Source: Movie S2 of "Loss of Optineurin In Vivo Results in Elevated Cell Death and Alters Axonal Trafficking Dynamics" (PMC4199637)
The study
The authors use zebrafish embryos carrying a premature stop codon in optineurin (optn sa0143) to test whether cellular defects reported after Optineurin loss in cultured cells also occur in a living animal.

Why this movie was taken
It is the mutant half of a wild-type/mutant pair on axonal vesicle trafficking. The embryo is a maternal-zygotic optn mutant (MZoptn), 2 days post-fertilization, anaesthetised and mounted on its side in agarose. A small bolus of Texas Red dextran was injected into the posterior spinal cord; the dextran is taken up by endocytosis and carried in longitudinal spinal axons. The imaged region lies anterior to the injection site. Single greyscale panel: bright puncta are dextran-labelled cargo, and axons are faintly labelled. Anterior is left, dorsal up. Stated field of view 50 µm × 50 µm (the file's frame is not square); one image every 5 s, 19 min 55 s in total. No clock or scale bar is visible in the frames checked; the video file may repeat images. The embryo can drift during imaging.

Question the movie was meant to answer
How do dextran-labelled puncta behave along spinal axons over time in the mutant?

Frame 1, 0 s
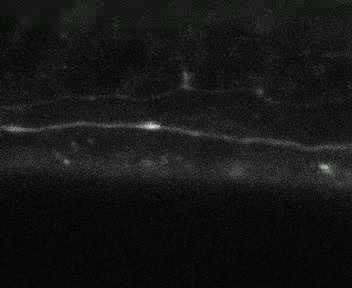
Longitudinal axons in the spinal cord of this 2-day-old embryo are carrying dextran taken up near the injection site, posterior to this region. Neurons normally sort endocytosed material into endosomes, which motors haul along polarized axonal microtubules: kinesins mainly toward the axon tip, dynein toward the cell body. Anterior-going cargo would be dynein-driven in a descending axon but kinesin-driven in an ascending one, so direction alone will not name the motor here. Optineurin is an adaptor that, in cultured cells, binds Rab8, huntingtin and myosin VI, and its loss has been reported to disturb vesicle trafficking. This embryo lacks both maternal and zygotic supply of the normal gene product, so the movie asks whether axonal cargo still moves without it.

At the start, one axon is continuously labelled and holds an elongated bright accumulation, with a weaker one farther anterior. These could be clustered endosomes or dextran-filled varicosities; a single frame cannot separate them, or tell moving from parked cargo. A thinner, fainter axon runs dorsal to it, with a spot along its course and a short dorsal projection that may be a branch. Ventral to both, scattered puncta lie in diffuse label without a clear axon, so their cellular home is uncertain.

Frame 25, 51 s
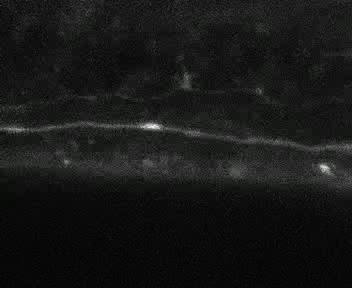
The labelled cargo in the main axon is parked over this interval. Its bright accumulation stays where it was, and the weaker anterior one shows no clear net displacement. Fast axonal transport, known from other work to run at roughly a micrometre per second, could have carried an endosome across much of this field in 51 s. The accumulation is therefore probably a stationary endosome cluster or a dextran-filled varicosity, and its immobility fits both. The spot on the dorsal axon and the ventral puncta also hold their places, and their slight changes in sharpness are no larger than compression and noise would produce.

The one local change is at the posterior edge of the field, where the main axon's label brightens in the picture shown from 43 s. Cargo may be entering from the injected side, but a single position cannot show motion. None of this shows a transport defect, because parked organelles are common in normal axons, and the interval holds only three different pictures, at about 0, 21 and 43 s.

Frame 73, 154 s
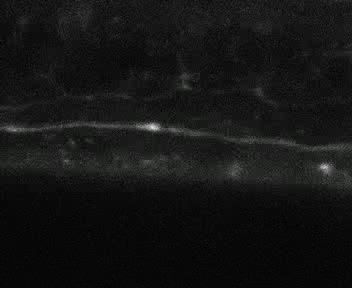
The main axon carries a small cargo anteriorly toward its parked accumulation, so some transport continues without normal Optineurin. A spot stands on the axon about 23 µm posterior to the accumulation at 64 s, 18 µm at 86 s and 12 µm at 107 s. It is faint near 9 µm at 128 s and again clear at 3 µm by 150-154 s. One endosome hauled along microtubules explains these ordered steps better than unrelated flicker. It averages about 0.24 µm/s and is not caught standing still.

That speed depends on the time scale. The file changes picture only about every 21 s, and if those pictures were really taken 5 s apart, as stated for the recording, the speed would be about 1 µm/s. That would be close to the 1.35 µm/s reported for one retrograde cargo in zebrafish lateral-line axons (PMC3585007). The direction alone does not say whether dynein or kinesin pulls it.

The large accumulation and the weaker anterior one stay in place, as do the ventral puncta. The dorsal axon keeps its spot and short projection, and turns ventrally about 10 µm farther posterior, without sign of growth.

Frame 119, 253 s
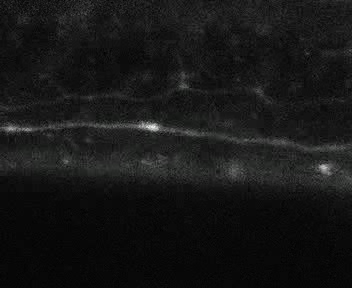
The moving endosome passes the main axon's parked accumulation and continues anteriorly toward the weaker one. At 171 s it makes the accumulation's anterior side bulge, about 2 µm from the centre. It is then a separate spot 6-7 µm anterior at 192-205 s, 12-13 µm at 214 s and 17-18 µm at 235-253 s, close behind the weaker accumulation. The steps continue those seen posterior to the accumulation at the same average rate, about 0.24 µm/s on the labelled time scale, and no picture catches it standing still. The parked site therefore does not block the axon: one cargo can run through while others stay, as expected if tethering, and not a lack of working track or motor, holds the large one.

The accumulation itself keeps its place, so its lengthening and shortening shoulder is at least partly this passing cargo. Running cargo shows that Optineurin is not strictly required for axonal transport in this embryo, but says nothing about how often such runs occur normally.

The dorsal axon can now be followed through its spot, which has the short dorsal projection and so may mark a branch point.

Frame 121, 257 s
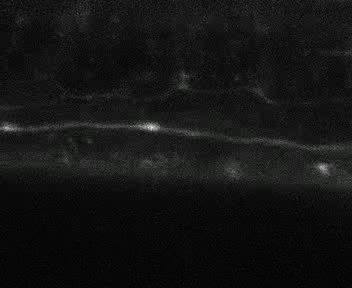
The moving endosome reaches the weaker anterior accumulation. At 253 s it was a separate spot just posterior to that site; at 257 s the spot is gone and the accumulation is more compact, with its bright core about half a micrometre farther anterior. This is the next step expected of the same run. Whether the endosome has fused with the parked material, stopped beside it or is simply crossing it cannot be told, because the two overlap at the edge of the field. The picture at 255 s repeats the one at 253 s, and since pictures change only about every 21 s, this is one sampling step and not a sudden jump.

The main axon's large accumulation remains parked, which extends its immobility to more than four minutes and still fits either a stationary endosome cluster or a dextran-filled varicosity. The dorsal axon's spot and the anterior ventral punctum dim or blur in the same step while the ventral turn sharpens, which is better read as a focus or coding change than as cargo movement.

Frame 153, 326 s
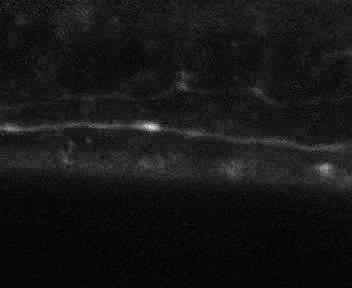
The main axon shows no further clear transport step over this interval. Its large accumulation stays parked, now for almost five and a half minutes, which suggests a stably held endosome group or a fixed varicosity rather than cargo making a short pause. A fainter bright stretch about 6 µm posterior to it also holds its place. Such fixed sites behave quite differently from the endosome that has just crossed the field, which changed position in every new picture.

The weaker anterior accumulation spreads back into an elongated shape by 281 s and stays that way. The endosome that reached it may have moved on out of the field or settled among the parked material; blur could also contribute, since the posterior ventral punctum broadens in place too. The dorsal axon is easiest to follow around 291-302 s and then fades on both sides of its spot, more likely from focus and compression than from growth or retraction. A quiet minute alone does not reveal a defect from Optineurin loss.

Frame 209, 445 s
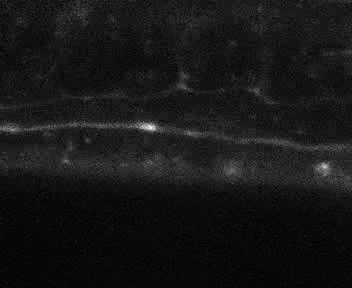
The main axon is still holding its large cargo in place, now for almost seven and a half minutes. The accumulation ends up less than half a micrometre farther anterior, but the posterior ventral punctum and the dorsal axon's ventral turn shift slightly the same way, so tissue drift explains this better than motor-driven movement. The fainter stretch posterior to it briefly tightens into a spot around 405 s, then elongates again without travelling. Endosomes might be regrouping there, though this is close to the flicker seen elsewhere. Such lasting stability suggests tethered organelles or a dextran-filled varicosity, not cargo between runs.

The dorsal axon can again be followed on both sides of its spot and into the ventral turn, along the same course as before. That supports the earlier view that its fading was optical and not retraction. No passing cargo is evident, but small, fast endosomes could be missed, so this does not establish a transport defect.

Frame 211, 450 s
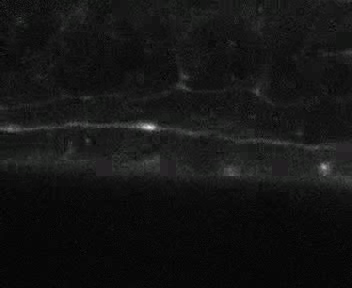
The axons show no transport step that can be trusted here. The picture at 448 s repeats the one at 445 s, so only 450 s is new, and it is coarsely compressed. The main axon's large accumulation is still parked at seven and a half minutes, and the weaker anterior one also holds its place.

The fainter stretch posterior to the large accumulation loses contrast without any spot appearing farther along the axon. Endosomes could have dispersed from it, but the anterior ventral punctum almost vanishes and the posterior ones look smaller in the same step, while blank blocks replace some of the diffuse ventral label. Image loss therefore explains these changes better than cargo leaving several sites at once. The dorsal axon keeps its course through the spot and ventral turn, with no sign of retraction. This interval adds no evidence for or against transport without normal Optineurin.

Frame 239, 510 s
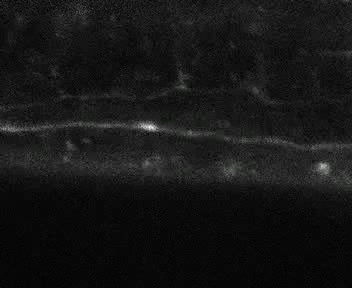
The main axon still holds its large cargo in place, now for eight and a half minutes, and no spot travels along it in this interval. The fainter stretch posterior to the accumulation regains contrast where it was before, and the anterior ventral punctum is visible again by 469 s. Both returns support the earlier view that image loss, not departing endosomes, caused their fading. The weaker anterior accumulation lengthens slightly toward the anterior, but by only about half a micrometre, which blur or slight drift could produce.

The main axon's shallow posterior dip becomes clearer and seems to sit slightly farther anterior by 480 s; tissue movement or recovering image detail explains this better than axon remodelling. The dorsal axon keeps its branch-like spot and ventral turn. Cargo this persistent is probably tethered or held in a varicosity, but without the wild-type comparison its immobility cannot be attributed to Optineurin loss.

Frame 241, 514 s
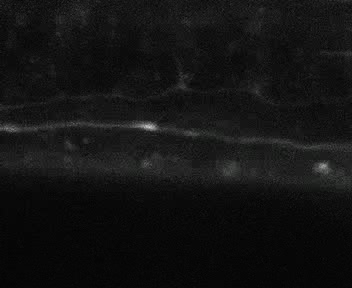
The axons show no transport step here. The picture at 512 s repeats the one at 510 s, so 514 s is the only new time point. The main axon's large accumulation is still parked. Its anterior side now tapers into a short tail, but no spot separates from it, so it does not show an endosome leaving. The weaker anterior accumulation looks compact again in the same place, which suggests its recent lengthening was blur rather than cargo spreading along the axon.

The dorsal axon can now be followed as an unbroken thread to its branch-like spot, across stretches that looked interrupted at 510 s. Successive pictures are about 21 s apart on the labelled time scale, and an axon would hardly rejoin at several points in that time, so those gaps were probably lost image detail. The ventral puncta soften together without moving, which fits the same cause. Nothing here bears on whether transport needs Optineurin.

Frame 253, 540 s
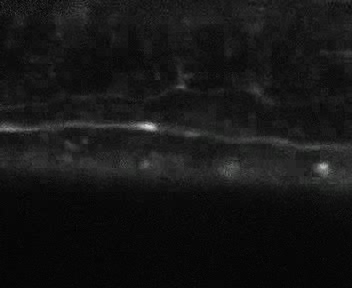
The axons show no transport step here, and the main axon's large accumulation is now parked at nine minutes. The picture seen at 514 s is held until about 533 s, so the unchanged accumulations and fainter posterior stretch in that time add no new observation. The one new picture begins at about 535 s; in it the parked sites keep their places and no spot stands out between them.

In that picture the weaker anterior accumulation looks longer, the posterior ventral punctum tightens and brightens, and the dorsal axon's ventral turn thickens while its thread breaks up anterior to the branch-like spot. These changes arrive together with coarse compression blocks, so they are better read as lost image detail than as endosomes regrouping or an axon retracting. The large accumulation still fits tethered endosomes or a dextran-filled varicosity. With so few independent pictures, this interval says little about how often cargo runs without normal Optineurin.

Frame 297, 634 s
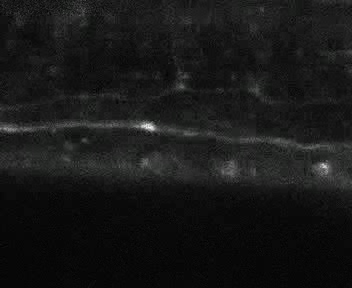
The main axon still holds its large cargo in place, now for more than ten and a half minutes, and no spot can be followed travelling along it. The weaker anterior accumulation and the fainter posterior stretch also keep their places, so endosome tethering or dextran retained in varicosities still fits best. Endosomes moving near a micrometre per second could be missed between the time points compared.

The dorsal axon's thread is visible again anterior to its branch-like spot by 555 s, and its ventral turn is narrower by 572 s, supporting the view that lost image detail caused the earlier change. Beyond the turn, a faint thread now continues posteriorly, roughly parallel to the main axon. It is already detectable at 572 s and fades and returns along the same course, so it is probably existing axon, not new growth. The anterior ventral punctum broadens without clear travel, perhaps from focus or compression. The interval neither shows transport nor establishes a defect.

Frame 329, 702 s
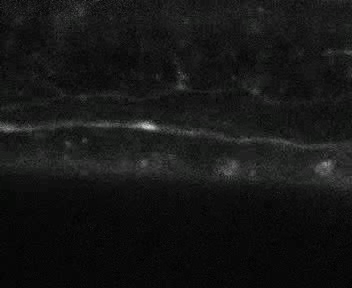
The main axon keeps its large cargo parked, now for almost twelve minutes, and no spot can be followed along it. The accumulation becomes slightly longer and less sharply peaked by 692 s, but it does not divide or release a travelling spot. The weaker anterior accumulation also stays put, while the fainter posterior stretch blends into the axon's label without reappearing elsewhere. Tethered endosomes or dextran-filled varicosities therefore remain the best explanations.

The most posterior ventral punctum loses its compact bright core around 668 s and then stays broader and dimmer in place. Its dextran-filled compartments could be spreading apart, but the main axon's posterior dip smooths in the same step, so focus or image coding is more likely. The dorsal axon becomes easier to trace anterior to its branch-like spot while its ventral turn fades and partly returns, which argues against retraction. This stillness alone does not show that Optineurin loss impairs transport.

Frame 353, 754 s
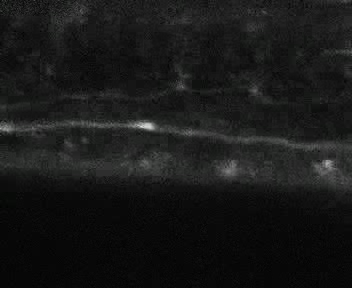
The main axon still holds its large cargo in place, now for more than twelve and a half minutes, and no spot can be followed leaving it or passing it. The fainter posterior stretch becomes distinct again where it was before, so its earlier blending into the axon's label was probably optical and not endosomes dispersing.

The dorsal axon's projection at the branch-like spot is clearest at 737-745 s, when it rises about 4-5 µm and appears to fork near its end. This supports a fine side branch or filopodium better than a lone endosome. Faint label already lay along much of this path at 702 s and the outline blurs again by 754 s, so growth followed by retraction is not established; focus could explain both.

The most posterior ventral punctum regains a bright core at 754 s, but coarse compression returns with it, so cargo regrouping is doubtful. Nothing here shows whether transport needs Optineurin.

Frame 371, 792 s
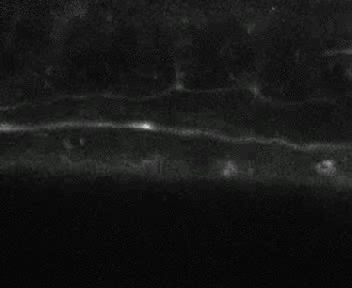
The main axon still holds its large cargo in place, now for more than thirteen minutes, and no endosome can be followed leaving or passing it. The accumulation looks smaller at 792 s, but the ventral puncta dim with it, so focus or image coding is likelier than cargo loss.

The most posterior ventral punctum now appears as a ring about 2.5-3 µm across with a darker centre; its outline was already notched by 773 s. Dextran may line a large compartment there, or several endosomes may surround an unlabelled space. Either would suit a cell body or phagocyte better than one small axonal vesicle, but the ring is clear only at 792 s and its cell is unknown.

The dorsal axon is traceable through its branch-like spot and ventral turn into a faint posterior continuation, supporting one existing axon. Its projection persists as a thin, straight process, but the fork is no longer evident, so the earlier fork is doubtful. Nothing here tests whether transport needs Optineurin.

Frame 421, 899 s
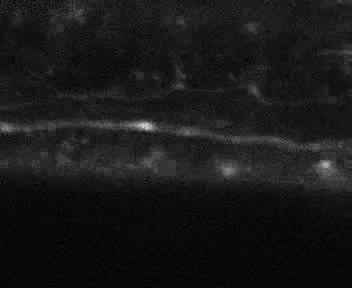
The main axon still holds its large cargo in place, now for almost fifteen minutes, and no endosome can be followed leaving or passing it. The fainter posterior stretch sharpens again at 899 s in its usual place, so it too looks like a fixed site.

The most posterior ventral structure keeps a hollow outline at 810 s, and less clearly at 829 s. By 846 s it has a bright dorsal core with a diffuse ventral-posterior tail, which lasts to 899 s. Its dextran compartments may be regrouping, or the cell itself may be shifting, as a phagocyte could. However, a diffuse ventral patch below the large accumulation becomes more distinct from 829 s, so a slow change in focal depth could explain both.

The dorsal axon's projection thickens and shows a second spot about 2 µm above its base by 846 s. This could be cargo in a side branch, but it does not clearly travel. The endosome that crossed the field in the first minutes remains the only clear transport without normal Optineurin.

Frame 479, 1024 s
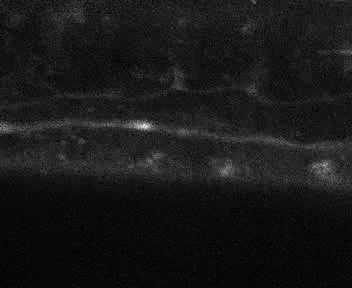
The main axon still holds its large cargo in place, now for seventeen minutes, and no endosome can be followed leaving or passing it. The accumulation lies less than half a micrometre farther anterior, but the dorsal axon's ventral turn and the ventral puncta shift similarly, so tissue drift explains this.

The most posterior ventral structure keeps its bright dorsal core through 940 s, then loosens by 983 s into a broad, rounded patch about 3 µm across, which lasts to 1024 s. Several dextran-filled compartments may be rearranging within one cell, perhaps a phagocyte. However, this resembles its earlier broad state, and the neighbouring punctum also loses sharpness, so drifting focus remains possible.

The dorsal axon's continuation beyond its turn repeatedly follows the same path, supporting existing axon. The second spot in its projection merges into a short, thick column by 1024 s, without visible cargo travel. Nothing here strengthens the evidence for transport without normal Optineurin, or shows a defect.

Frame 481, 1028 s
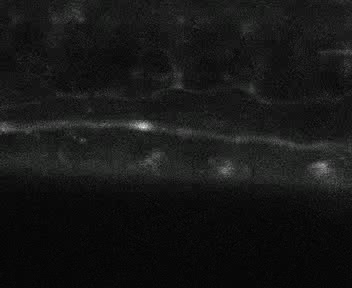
The axons show no transport step that can be trusted here. The picture at 1026 s repeats the one at 1024 s, so only 1028 s is new. The main axon's large accumulation is still parked. The fainter stretch posterior to it loses contrast, and a weak spot now stands out on the axon about 7 µm farther posterior. An endosome covering that distance between pictures about 21 s apart would need only about 0.3 µm/s, similar to the earlier moving cargo but in the opposite direction. However, some label remains at the fainter stretch, which has faded and returned in place before, and the spot is weak and seen only once.

The dorsal axon's projection is narrower again, so its thick column at 1024 s was probably blur and not accumulated cargo. The most posterior ventral structure also tightens around a bright core within this step. Such quick switching favours focus or image coding over dextran compartments regrouping in a cell, and weakens the phagocyte suggestion.

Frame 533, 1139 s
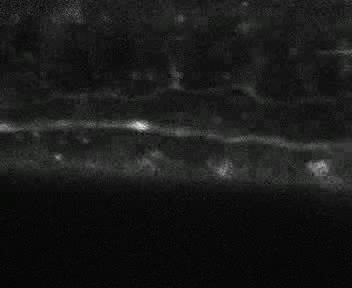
The main axon still holds its large cargo in place, now for about nineteen minutes, and no endosome can be followed leaving or passing it. The accumulation's small anterior shift is shared by the dorsal axon's turn and the ventral puncta, so it is tissue drift. The fainter posterior stretch is distinct again, while the spot seen behind it at 1028 s does not travel and lies where the axon bends. That weakens the transport reading.

The clearest change is ventral to the axons, about 12 µm anterior to the large accumulation. A diffuse streak there at 1028 s gives way to a weak spot by 1064-1084 s, which then sharpens in place until 1139 s. Dextran compartments may be gathering in one cell, or a fixed punctum may be entering focus; its lack of travel argues against axonal transport.

The most posterior ventral structure regains an arched, partly hollow outline from 1084 to 1120 s. Its recurrence suggests a real large compartment or cell, though it does not show regrouping. The early crossing remains the only clear transport without normal Optineurin.

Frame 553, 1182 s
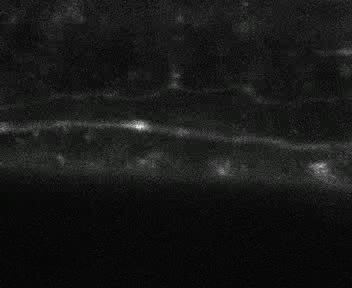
The main axon still holds its large cargo in place, now for almost twenty minutes, and no endosome can be followed leaving or passing it. The fainter posterior stretch blends into the axon's label at 1161 s and is distinct again in the same place at 1182 s, as expected of a fixed site. Stable tethering or a dextran-filled varicosity remains the best explanation for both.

The ventral spot that had sharpened anterior to the accumulation is compact at 1161 s, then dimmer and blurred at 1182 s without travelling. Neighbouring ventral label dims too, so focus or image coding is likelier than dextran compartments dispersing, and the earlier idea that they were gathering there is weakened.

The dorsal axon is now traceable farther anteriorly, probably because existing axon is better resolved. Its projection again shows two stationary spots, perhaps parked cargo in a side branch. Without normal Optineurin, this axon shows both lasting parking and, in the first minutes, one cargo that ran across the field; neither by itself shows a defect.

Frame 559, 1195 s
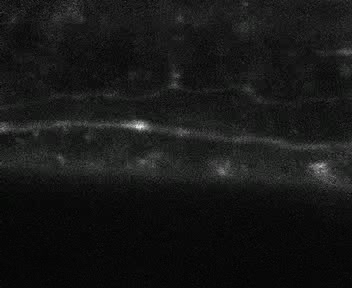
The axons show no change here, but this adds no biological evidence: the pictures from 1186 to 1195 s repeat the one at 1182 s, down to the background grain. They therefore cannot lengthen the time for which the main axon's cargo is known to be parked, or show whether any endosome passed in the last seconds.

Over the whole recording, the mutant's main axon kept its large accumulation and its weaker fixed sites in place for nearly twenty minutes, apart from slight tissue drift. Tethered endosomes or dextran-filled varicosities probably explain this. One endosome did move: between about 43 and 257 s it crossed the field anteriorly, past the large accumulation, without a visible stop. Transport along axons is therefore possible without normal Optineurin. The wild-type companion recording shows cargo that also runs anteriorly but slows and stops on the way, so the mutant run looks more continuous. With one clear mutant run, that is a lead and not proof of altered transport.

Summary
Neurons sort endocytosed dextran into endosomes, which motors can haul along axonal microtubules or leave parked. This Optineurin-deficient embryo shows both. The main axon's large accumulation, the weaker one anterior to it and the fainter stretch posterior to it keep their relative places for nearly twenty minutes. The large accumulation ends about 1.5 µm farther anterior, but the dorsal axon's branch-like spot shifts equally, so the tissue drifted. Tethered endosomes or dextran-filled varicosities would explain such fixed sites.

One endosome runs through them. It appears at the posterior edge at 43 s, advances in every new picture, passes the large accumulation at 150-171 s and reaches the weaker anterior one at 257 s. No other comparable mover appears on the main axon, and none on the dorsal axon, which keeps its course and projection without established growth or retraction. The main axon slowly blurs while one ventral patch becomes brighter and sharper, so focal depth probably drifted; that, with compression, could explain much of the change in the ventral structures.

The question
The movie answers partly. Dextran-labelled cargo in these mutant axons can be parked for the whole recording (0, 326, 540, 899 and 1182 s, allowing for drift), yet one endosome crosses about 45 µm anteriorly without a visible stop (64, 86, 107, 150, 192, 214 and 235 s). Normal Optineurin is therefore not required for such a run. It advances 3-6 µm between pictures, averaging about 0.24 µm/s on the labelled times. The file holds only 56 different pictures, not the 240 expected from 5-s sampling over this time. If they were taken 5 s apart, the speed would be about 1 µm/s.

In the wild-type companion movie, which has the same picture spacing, endosomes also move anteriorly, but usually only 1-3 µm per picture while moving. One nearly stops twice and then stays about ten pictures near the anterior edge. The mutant run was faster and less interrupted. With one clear run against a few wild-type ones, in different axons, this suggests altered pausing but cannot establish it. Dim, fast or brief movers could be missed, and direction does not identify the motor.

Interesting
1. The moving endosome passes the parked accumulation (150, 171 and 192 s) with no stop that the sampling can resolve, so the axon is not blocked there. I am confident of the passage. The parked sites could be tethered endosomes, or varicosities filled by dextran that entered through injured membrane. Rab5, Rab7 and synaptophysin reporters with a membrane marker would separate these, and photobleaching would test exchange.

2. The dorsal axon's short projection persists and sometimes contains two spots (846 and 1182 s). It may be a side branch holding cargo. I am moderately confident of the projection, less so of the cargo. Sparse membrane labelling with z-stacks and an endosome marker would test this.

3. Three ventral patches lie roughly 11-14 µm apart (899 and 1195 s), and the most posterior sometimes looks hollow. They could be dextran-containing cells, perhaps floor plate, neurons or phagocytes. The spacing is visible, but three patches are few and identity is a guess. Floor-plate, neuronal and microglial reporters in z-stacks would distinguish them.

